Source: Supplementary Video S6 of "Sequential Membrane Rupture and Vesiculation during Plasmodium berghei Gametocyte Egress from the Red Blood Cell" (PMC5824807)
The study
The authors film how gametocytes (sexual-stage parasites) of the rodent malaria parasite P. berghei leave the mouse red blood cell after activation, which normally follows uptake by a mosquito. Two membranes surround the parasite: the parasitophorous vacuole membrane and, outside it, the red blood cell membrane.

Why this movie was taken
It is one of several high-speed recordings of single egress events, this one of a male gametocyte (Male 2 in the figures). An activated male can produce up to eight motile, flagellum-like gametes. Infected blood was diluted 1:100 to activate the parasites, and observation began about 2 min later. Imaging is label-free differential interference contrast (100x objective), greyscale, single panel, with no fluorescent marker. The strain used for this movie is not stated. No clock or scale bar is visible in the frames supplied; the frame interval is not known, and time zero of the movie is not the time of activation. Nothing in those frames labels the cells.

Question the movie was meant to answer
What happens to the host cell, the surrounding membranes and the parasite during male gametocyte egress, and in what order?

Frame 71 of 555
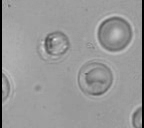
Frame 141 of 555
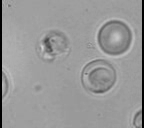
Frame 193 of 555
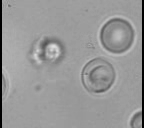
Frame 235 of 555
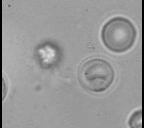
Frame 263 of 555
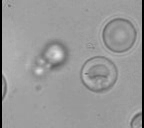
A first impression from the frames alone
One fixed pole holds the hemozoin, the pale bodies, the opening and the lasting tether. Seen: dark grains (probably hemozoin) face the pale bodies at 71-143. The ghost bulges and goes ragged on that side (143-165), and the first filament leaves that ragged region (about 170-175). When the body is sharp again (349-555), the grains still face the attached remnant, even as the remnant swings to a new angle by 543-555. Inference: the egress site may be set by a parasite polarity that exists before the host membrane opens, with the remnant fixed to that pole. A simpler reading is that the parasite was pressed against the opposite wall, so free space, debris and opening could only be on this side. The background does not mention polarity. One cell cannot decide.

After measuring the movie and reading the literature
Pigment side faces exit in one malaria cell
In one male malaria parasite the dark pigment stays roughly on the side of the membrane debris, the exit and the leftover host membrane, but in the only other movie opened where the pigment side could be read it did not, so one cell for and one against cannot show a fixed exit pole.

What cannot be answered comes first. Whether a parasite pole sets the exit needs pigment-to-pore angles in many cells, in 3D. Among six movies seen, only two have a readable pigment side: one agrees, one disagrees.

In the movie itself the reader's picture is mostly there. The dark grains, probably hemozoin, sit at the parasite edge facing the pale bodies from frame 67 to 165, with a mean difference near -27 deg. The ragged side and the first filament, about frame 169-171, are at the lower left too. From about frame 345 the grains again face the attached remnant and the two swing together (r = 0.91). Part of the frame-to-frame agreement may come from the shared fitted centre. A neighbouring red cell shows little one-sided darkening (0.03-0.06 against 0.3), although its weak direction correlates at 0.47 with the late grain angle. The grains are always offset, by 11-54 deg, and are unreadable through about frames 187-335. One pole fixed across opening is therefore not shown.

The step to a pre-set exit pole is not supported. A simpler account is geometric: an off-centre parasite leaves free space on one side, vesicles gather there, the host membrane opens there and its remains stick nearby. Just before opening, the bodies (227 deg) are closer to the filament (about 240-250 deg, by eye) than the grains are (203-207 deg). This is modest support: earlier, the bodies lie midway; my ghost-margin measure was too noisy, with the widest bin elsewhere in six of seven frames; and grains and bodies already correlate before opening (r = 0.63), which favours a pole.

Male 1 (S5) weighs against pigment as the marker. Its grains shift by about 70 deg or less before opening while the free space stays up and right; at opening they point left, while the filament leaves upper left and the large lobe lies upper right. Those last angles were judged by eye, several circle fits are rough, and filament and lobe are themselves well apart, so the geometric account is imperfect there too. Male 3, Male 4, S9 and Female 1 gave no usable pole.

The source paper already reports the off-centre parasite, the pore towards the vesicles in all males and the lasting vesicles; pigment was not found there. In P. falciparum males one spindle pole aligns with the pore before ejection, so polarity in egress is an existing idea. It may hold in P. berghei, but this label-free movie did not test it. What remains is a pigment coincidence in one cell.

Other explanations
1. Parasite polarity set before opening, with pigment as its marker: about 8%. For: this cell, constant sign of offset, pre-opening correlation r = 0.63. Against: Male 1 (1 of 1 other readable movie), where grains move round the cell and sit away from filament and lobe.
2. Polarity set by the spindle pole/MTOC or by osmiophilic-body discharge, pigment irrelevant: about 20%. For: spindle-directed egress in each P. falciparum egress scored; male osmiophilic bodies said to release at few foci. Against: nothing specific; these structures are invisible here, so it is untested. It is compatible with the geometric account.
3. Shading or a diffraction fringe from vesicles making a false dark pole: under 5% as the whole cause. For: defocus changes the cell strongly at frames 187-335, and late grain angle correlates with red-cell rim direction, r = 0.47. Against: red-cell asymmetry 0.03-0.06 versus 0.3, and discrete grains. A small contribution is not excluded.
4. Grains drawn towards the tether after opening: cannot explain frames 67-165; not excluded later.

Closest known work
PMC5824807 (source, opened): same vesicle-pore-remnant geometry; no pigment or polarity claim found.
PMC8853644 (opened, passages): nearest polarity result. One spindle pole of P. falciparum male gametocytes aligns with the red-cell pore before ejection, in each egress scored. Differs: species, tubulin marker, ejection direction rather than remnant, no pigment in the passages returned.
PMC6766862 (opened, passages): P. berghei male osmiophilic bodies cluster and release at few foci (citing earlier work); no pigment link.
PMC13183284 (opened, passages): single-site vacuole rupture in asexual P. falciparum; different stage.
PMC10719364, PMC8789139: search results only, not opened.
Left as new: pigment on the exit/remnant side in 1 cell, contradicted by 1 sister cell.

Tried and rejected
- Shading as the whole cause of the dark pole: rejected with the rim control; the first version was flawed and is not relied on.
- Pigment as a repeatable exit marker in S1, S5, S7, S8, S9: not found; only S5 was measured, the rest judged by eye.
- Ghost-margin direction as a measure of free space: tried, too noisy to carry the argument.
- Grains through frames 187-335: unreadable.
- Late co-rotation as proof of pre-opening polarity: rejected, since any adherent remnant gives it. The pre-opening correlation (r = 0.63, 17 serial frames, shared centre) is weak evidence for the pole and is counted as such.
- Not done: jitter-free centre, 3D angle, random-angle test across cells, S2-S4, Figs 3-7 images.

